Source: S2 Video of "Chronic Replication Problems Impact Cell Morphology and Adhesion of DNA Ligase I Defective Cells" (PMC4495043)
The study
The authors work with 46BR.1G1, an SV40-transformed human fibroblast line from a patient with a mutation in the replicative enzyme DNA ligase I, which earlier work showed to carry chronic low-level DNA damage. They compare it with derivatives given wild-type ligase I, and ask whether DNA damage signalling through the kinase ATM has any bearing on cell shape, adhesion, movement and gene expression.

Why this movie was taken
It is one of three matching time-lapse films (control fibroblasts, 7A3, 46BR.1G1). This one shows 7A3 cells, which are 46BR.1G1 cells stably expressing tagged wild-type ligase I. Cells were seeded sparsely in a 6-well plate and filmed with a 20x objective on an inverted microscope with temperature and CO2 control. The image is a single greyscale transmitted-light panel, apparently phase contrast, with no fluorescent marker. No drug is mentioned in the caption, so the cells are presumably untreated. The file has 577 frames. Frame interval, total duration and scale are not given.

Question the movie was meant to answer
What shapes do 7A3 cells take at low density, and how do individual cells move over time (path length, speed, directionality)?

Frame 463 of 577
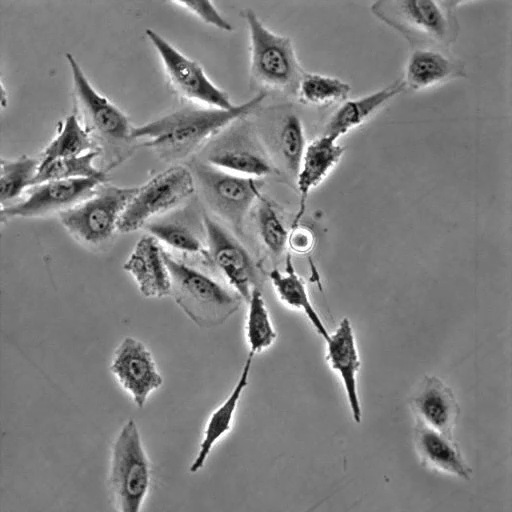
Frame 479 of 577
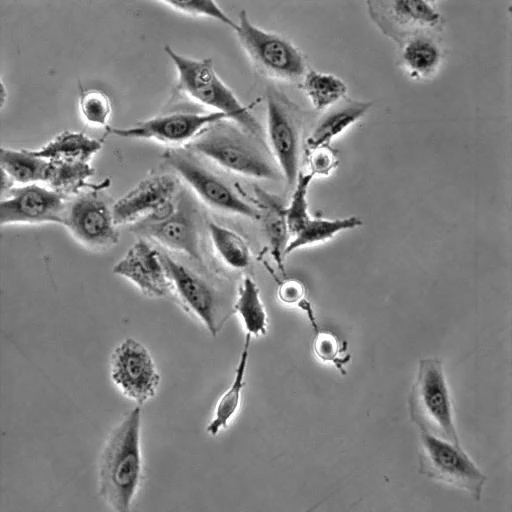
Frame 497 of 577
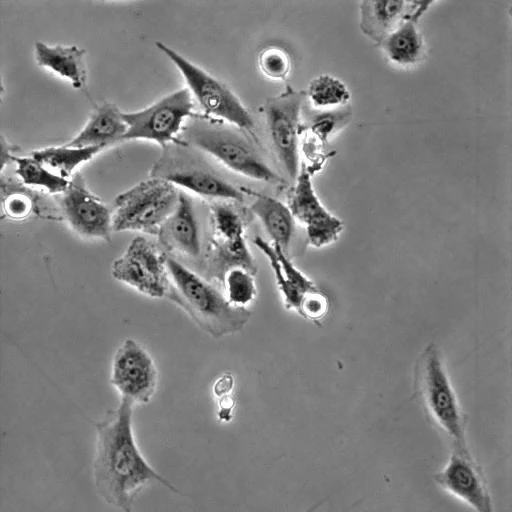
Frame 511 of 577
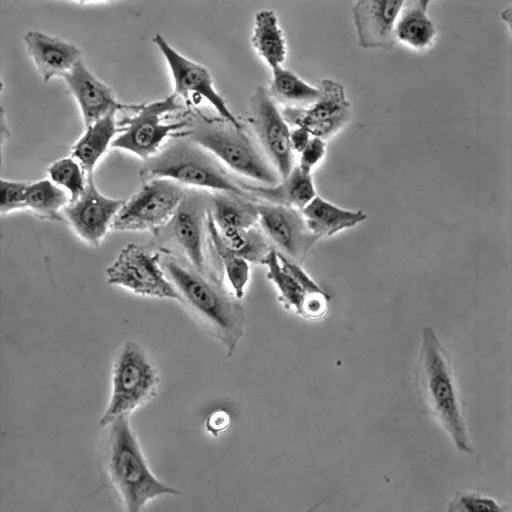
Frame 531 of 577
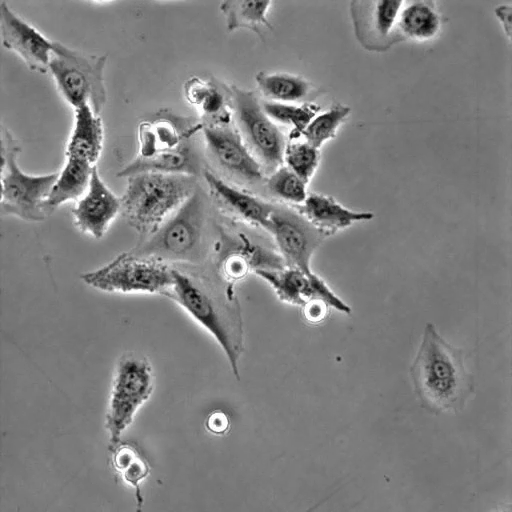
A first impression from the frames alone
Two kin cells round together; one divides, the other stays a sphere for about 100 frames. Seen: at frames 478-479 two spheres are joined by a beaded strand. The upper cleaves by about 483-494 and respreads. The lower remains smooth, bright and undivided to frame 577, while most mitoses here last only a few frames. It keeps a sharp refractile outline and does not visibly fragment. Inference: prolonged mitotic arrest, or death without blebbing. Their shared ancestry is probable, not certain. The difference between likely sisters argues against a general culture effect and favours unequal inherited damage, centrosome or chromosome errors. This is also the second pair, after the bridging cell's daughters, in which the outer of two strand-linked sisters fails.

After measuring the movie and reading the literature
One sister divides, the other stays round
In one pair of probable sister cells, both rounded up within about half an hour of each other; one split after about 70 minutes, while the other was still an undivided, intact-looking sphere when filming ended roughly 8.5 hours later, its final fate unknown.

No marker of mitosis or life exists in this film and the film ends before the cell's fate is known, so what follows is one case read from shape and timing.

Near the end of the 7A3 film, two strand-linked cells at the lower edge of the right-hand cluster round up almost together. The upper becomes a sphere at frame 469 and cleaves at 483. The lower retracts at 473-476 and stays a smooth, undivided sphere to frame 577, found in 103 of 103 frames. The paper's distance and velocity plots imply about 5 min per frame: the sister took about 70 min, the sphere at least 8.5 h.

Nineteen mitoses timed in the same field had a median of 7 frames and a maximum of 18. The sphere is far outside that range, though a separate irregular cell stayed round for 33 frames before re-spreading.

Tracing back leads to one mother that cleaved near 212. Crowding at 253-290 makes sisterhood probable rather than certain. Both cells rounded about 21-22 h after birth.

I favour prolonged mitotic arrest, at 65-70%. The sphere formed beside a dividing sister, on retraction fibres, and never blebbed or broke up. One control cell of similar appearance waited about 6.3 h and then became active, though a neighbour rounded at the same place and the outcome is not fully resolved. Some measurements point the other way: the dark core shrank by 18% before partly recovering, the bright ring slowly strengthened, and a dying-looking control cell also stayed bright for about 100 frames, although it turned irregular. Quiet death therefore keeps about 25%.

The second pair offered by the first reader is not a repeat: its outer cell fails to cleave and then flattens as a single cell. The sister asymmetry thus stands at one pair in one movie, and was not tested in the others. Nothing here points to ligase I: 7A3 is complemented, the control film has a long sphere, and the 46BR.1G1 film, with few cells, has none. Unequal inherited damage is untested and cannot be told from chance.

The source paper's text, Fig 1 and S2 Fig do not treat mitotic timing. Varied fates of arrested cells within a clone are known under drugs. A weak lead is that the mother, sister and two possible relatives were also slow, but that grouping was chosen afterwards.

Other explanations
1) Quiet death or loosening after rounding, leaving a refractile sphere: about 25%. For: the slow rise in contrast, the core dip, no dye, and a control cell that stayed refractile for about 100 frames. Against: that cell became irregular by about 320, and the dying S3 cell went from a sphere at 454 to a broken outline at 458; the target stayed round throughout.
2) Tracking error: <3%. 103 of 103 frames found, continuous rounding seen.
3) Not sisters: about 10-15%, from crowding at 253-290. It would leave the long sphere but remove the sister comparison.
4) Light or culture stress as a contributor: not excluded; a control cell shows a long sphere too.
5) Ligase I defect: not supported by these films; 7A3 is complemented, and the uncorrected S3 film shows no long smooth sphere, but it has few cells and is one film.

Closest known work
Nearest opened: PMC3006339 (passages): in drug-imposed mitotic arrest, slippage and death compete independently and stochastically, so cells of one clone differ in fate. Same: varied outcome of long mitosis. Differs: drugs and cancer lines; no spontaneous sister pair in the passages read.
PMC12550545 (opened, passages): review of mitotic duration and fate, with p53-dependent memory passed to daughters as G1 arrest. Differs: these SV40 cells should lack working p53 (established knowledge), and here a daughter stalls in mitosis.
PMC2289843 (abstract only): multipolar mitosis in cancer and transformed cells. PMC10620154 (abstract only): light prolongs mitosis in fluorescence imaging.
Left as new: only one unlabelled example, untreated, in this line.

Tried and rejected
First ring detector returned nothing; the replacement finds visible mitoses and the target but over-detects halos and debris, so durations were read by eye by one observer. Outer-radius fit failed (nan), so size rests on dark-core radius alone. Whole-field drift estimates were unstable and not used. Interpolated or duplicate frames not found. "Outer sister fails" as a repeated pattern rejected. Event R was mis-centred and dropped.

